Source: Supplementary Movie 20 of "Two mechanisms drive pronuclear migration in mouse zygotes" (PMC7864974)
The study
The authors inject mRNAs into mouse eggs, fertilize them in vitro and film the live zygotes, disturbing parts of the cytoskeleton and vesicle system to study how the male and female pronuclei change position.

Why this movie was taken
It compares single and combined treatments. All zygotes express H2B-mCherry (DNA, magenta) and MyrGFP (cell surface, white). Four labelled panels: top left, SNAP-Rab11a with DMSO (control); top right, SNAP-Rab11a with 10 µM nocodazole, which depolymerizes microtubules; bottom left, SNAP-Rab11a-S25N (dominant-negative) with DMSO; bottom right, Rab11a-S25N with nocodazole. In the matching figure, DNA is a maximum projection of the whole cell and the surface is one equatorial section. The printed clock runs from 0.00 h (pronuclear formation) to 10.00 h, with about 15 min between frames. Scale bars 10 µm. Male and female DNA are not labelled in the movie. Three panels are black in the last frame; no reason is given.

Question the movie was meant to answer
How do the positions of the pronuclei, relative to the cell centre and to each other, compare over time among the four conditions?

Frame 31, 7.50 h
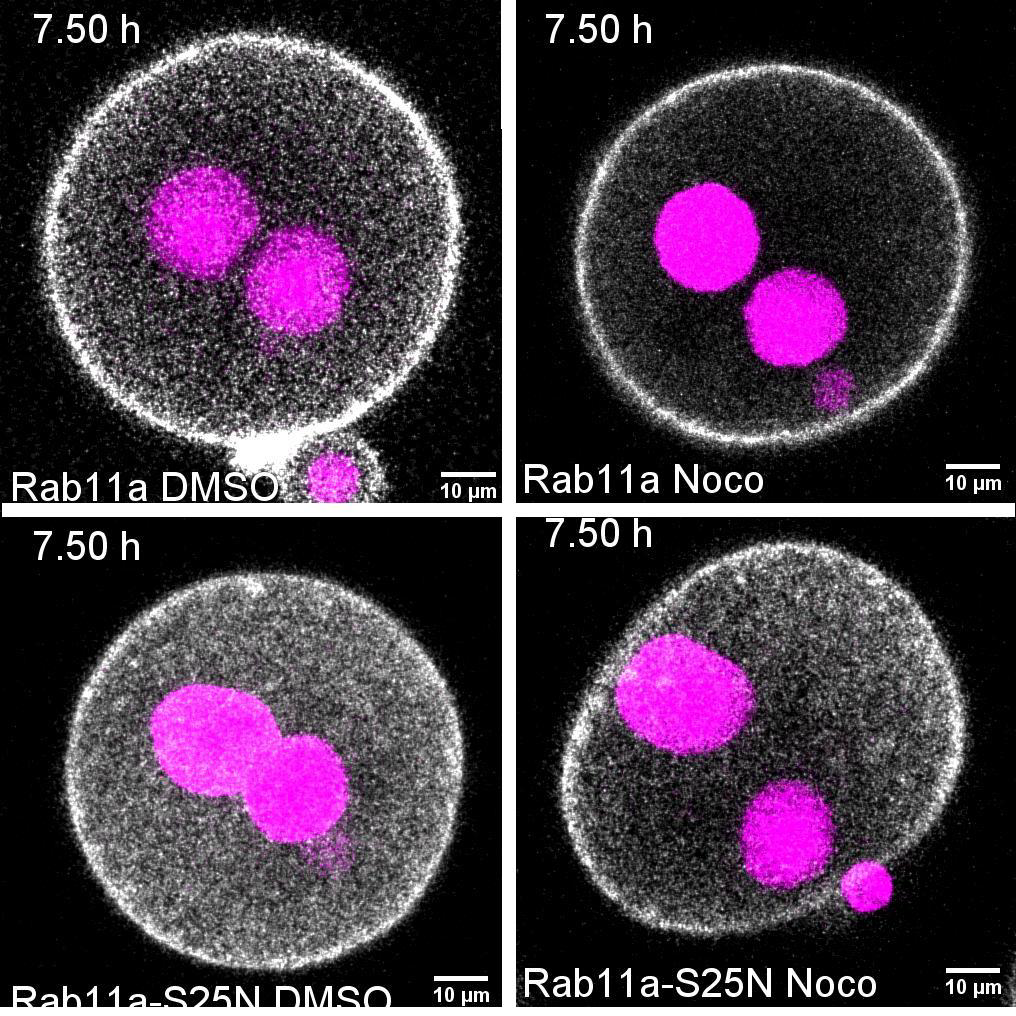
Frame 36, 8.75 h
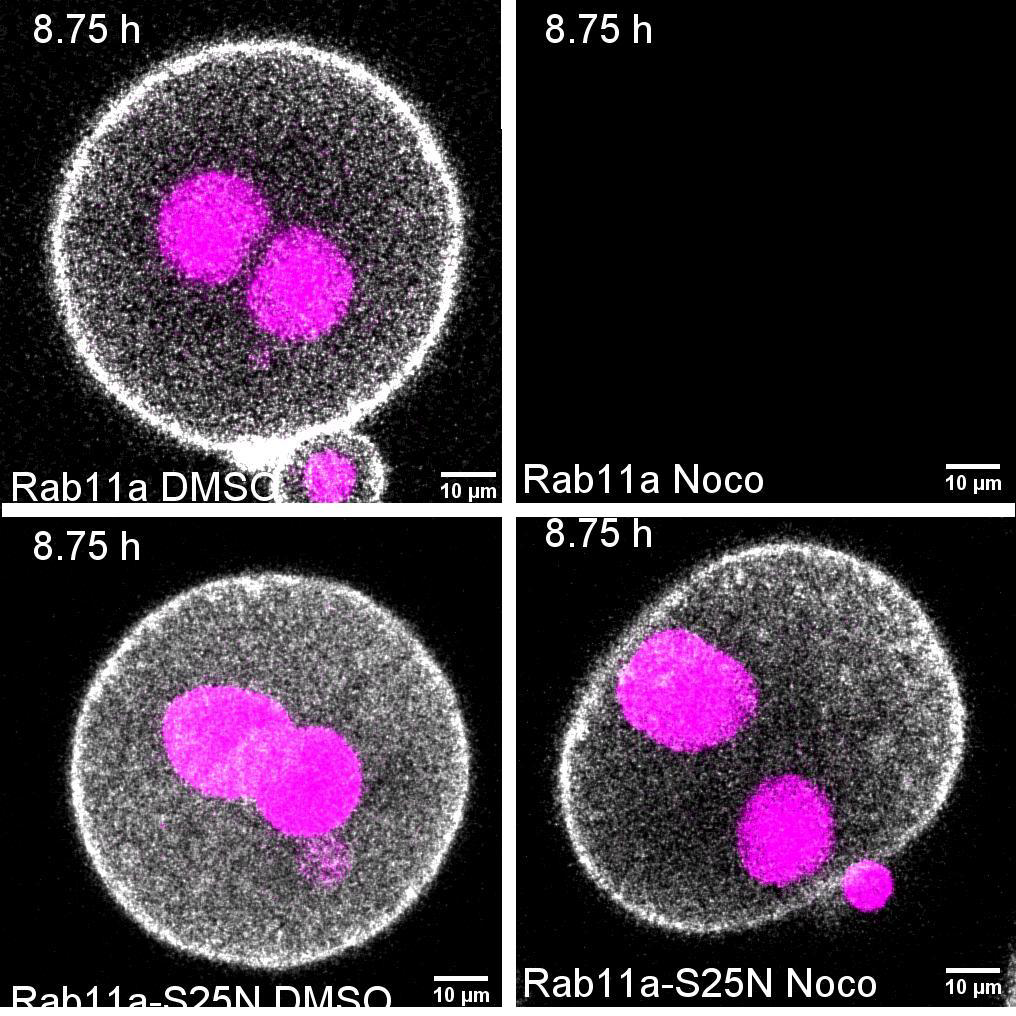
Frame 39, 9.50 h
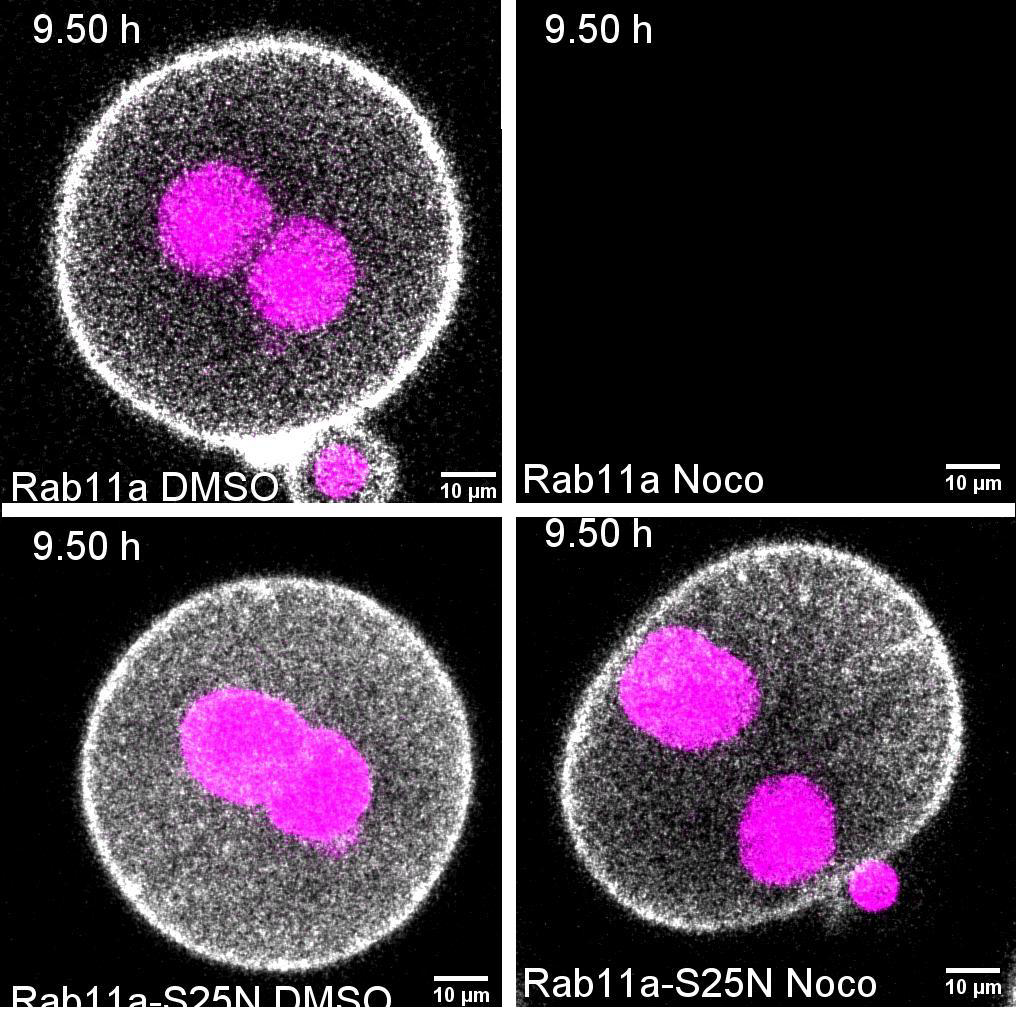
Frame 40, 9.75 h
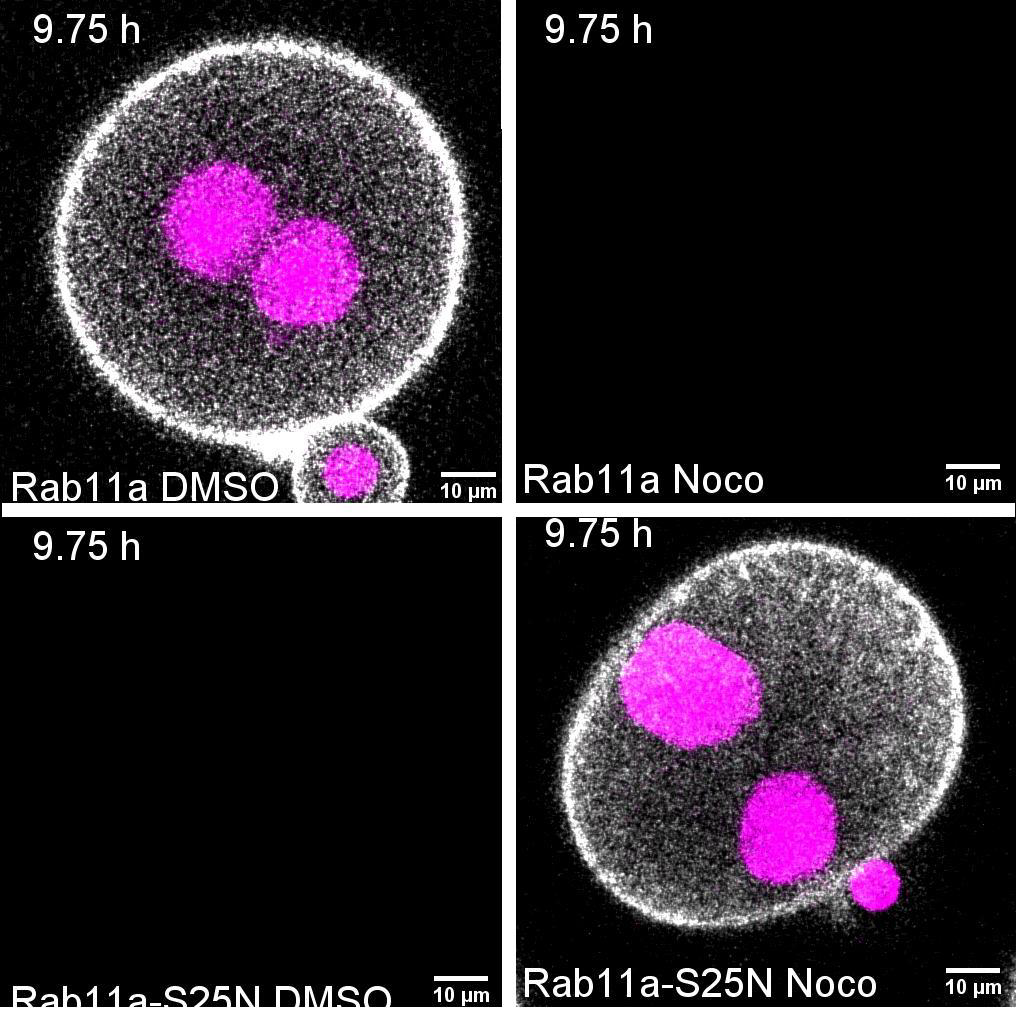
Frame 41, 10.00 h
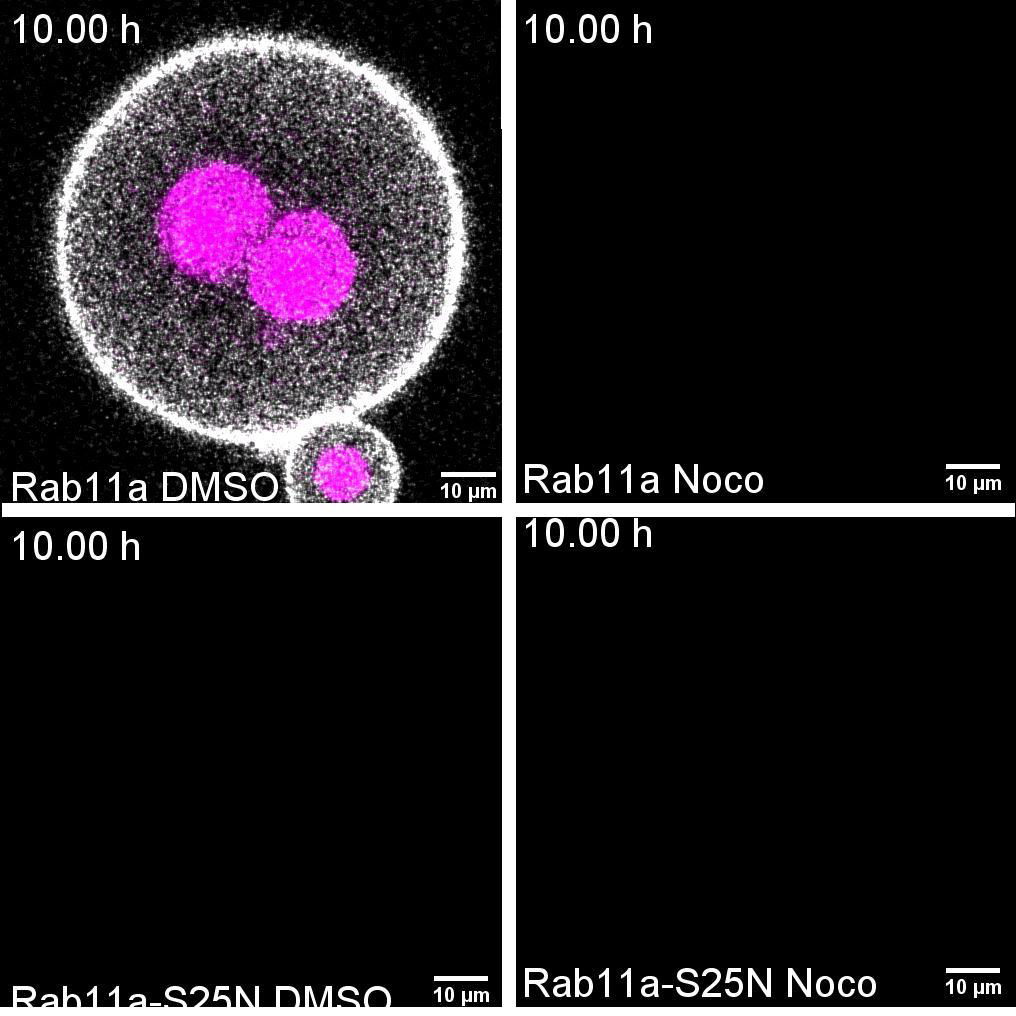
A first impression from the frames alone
MyrGFP over the male but not the female suggests the S25N pair is tilted in depth, not closing further. From about 8.00 h cytoplasmic MyrGFP speckle lies over the male, including the overlap, while the female stays almost free of it. MyrGFP is one equatorial section and DNA is a projection, so a nucleus in the section should exclude the cytoplasmic signal. The male may therefore have moved largely out of that plane while the female stayed in it. Projected spacing falls from about 17 to 14-15 µm, less than the sum of the radii of nuclei about 20-25 µm wide, which also requires a depth offset or deformation. The true spacing may be steady, and centring in depth is untested. This goes beyond the notes' rotation caveat because the movie itself carries a depth cue.

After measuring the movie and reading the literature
Overlapping egg nuclei sit at different depths
In one filmed mouse egg, the father's and mother's nuclei look overlapped partly because they lie at different heights: the imaged slice passes first mainly through the father's nucleus and later mainly through the mother's, so their apparent late approach cannot be read off the flat picture.

The deciding test, 3D centroids, could not be run; the stack is not in the files. What follows is one zygote.

A nucleus cut by a confocal section leaves a hole in cytoplasmic MyrGFP. DNA here is a projection and MyrGFP one section, so the holes tell which pronucleus lies at the imaged level. I read them from the green channel, which carries almost no magenta.

The cue is real. At 8-9 h the male has MyrGFP at 0.72-0.77 of cytoplasm, the female 0.36-0.43, and plain cytoplasm discs never fall below 0.96. The history differs from the first reader's. At 3-5 h the male was excluded (0.50-0.57) and the female was not (0.87-0.95). She entered at 5.75-7.25 h as the male partly left. A second measure shows the same crossing and it is visible. By 9.5 h both are partly in the section.

So the pair did not share a level well before 8 h. How the offset changed is inferred. With nuclei on opposite sides of the section, a sphere model gives a steady 12.5-14.5 µm; on the same side it would give a growing tilt, but then the spheres would interpenetrate by 4-5 µm. I favour no growth, at 0.6.

'Not closing further' is not established. Projected spacing fell from 18.6 to 15.8 µm by 5.25 h, stayed near 16.5, and dropped after 8.75 h to 14.5 µm. Modelled 3D spacing falls from 22.4 to 19.6 µm, from above the radii sum to below it. Foreshortening and some real closing or flattening can coexist. The male is elongated, so shape contributes.

Why the section changes nuclei is untested: drift, rolling, slice choice, or movement in the cell. Section radius is uninformative near the equator and polar-body tracking failed.

Unequal exclusion occurs in 8 of 11 zygotes, and in 4 of 4 other movies measured, including untreated and control ones. It is therefore not confined to Rab11a-S25N, although the small matched comparison is S25N 2 of 2 against Rab11a 0 of 2 without drug. A sustained reversal was scored in this zygote only; Rab11a with nocodazole crosses weakly at one frame.

The authors measured distances in 3D. Fig. 9d gives 18-19 µm on average for this condition, whiskers about 16-22.5, so the displayed 14.5 µm is probably foreshortened. Their plots are not affected. Nearest known work is the source itself; only a caution on reading this movie is new.

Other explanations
(1) Reader's version: new tilt from about 8 h, male moves out and female stays. Against: female enters at 5.75-7.25 h, male change starts by 6 h. For: male does lose exclusion; same-side geometry would give growing tilt. 0.2.
(2) Real late closing or flattening. For: projected drop after 8.75 h, modelled 3D falls 2-3 µm from its peak, radii sum overtakes spacing. Against: last frames only, overlap biases the fit, model error +/-2 µm. 0.6; compatible with a depth offset.
(3) Male loses exclusion within the section (leaky or early envelope breakdown). Against: sharp residual hole, one-sided loss, recovery at 9.5 h. 0.04.
(4) Display or cross-talk artefact. Against: green channel only, opposite changes in the same frames, null discs >=0.96 from 7 h. 0.02.
(5) Deformation: male outline about 27 x 21 µm with an off-centre hole, so shape accounts for part of the overlap. 0.7 as contributor.
(6) Zygote rolling, drift or slice change as cause of the reversal: section radius 35.1-35.8 µm does not discriminate near the equator; polar-body tracking failed in several frames and its early motion did not fit one rigid body. 0.6 together, against 0.4 for movement inside the cell; not tested.

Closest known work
Nearest: PMC7864974 (source, opened): 3D inter-centroid distance at NEBD for this condition; new here is only the depth reading from MyrGFP in one zygote and the reversal of the excluded nucleus. PMC4725770 (opened, passages): mouse pronuclei coarsely centred, rarely at the exact centre, sometimes 30 µm apart; no depth offset in projection. PMC6814755 (opened, passages): apposed primate pronuclei usually oblique to the animal-vegetal axis; different species and axis. PMC8713988 (search opening only): zygote shape and cross-section changes, circulation; a lead, not a test.

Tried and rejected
3D centroids: no stack available. Watershed split biases centres and its cell mask fails at frames 38-39; replaced by ellipse fits. First ellipse run gave no output, rerun coarser. Polar-body tracking too noisy. Section radius lacks power for drift. X-order labels block reversal claims in Movies 1 and 9. Movie 2 opened, not measured. My earlier statements that mismatch was in 5 of 5 movies, that spacing was flat from 3.25 h, and that the section shifted by 8 µm are withdrawn. No search hit described this depth cue.

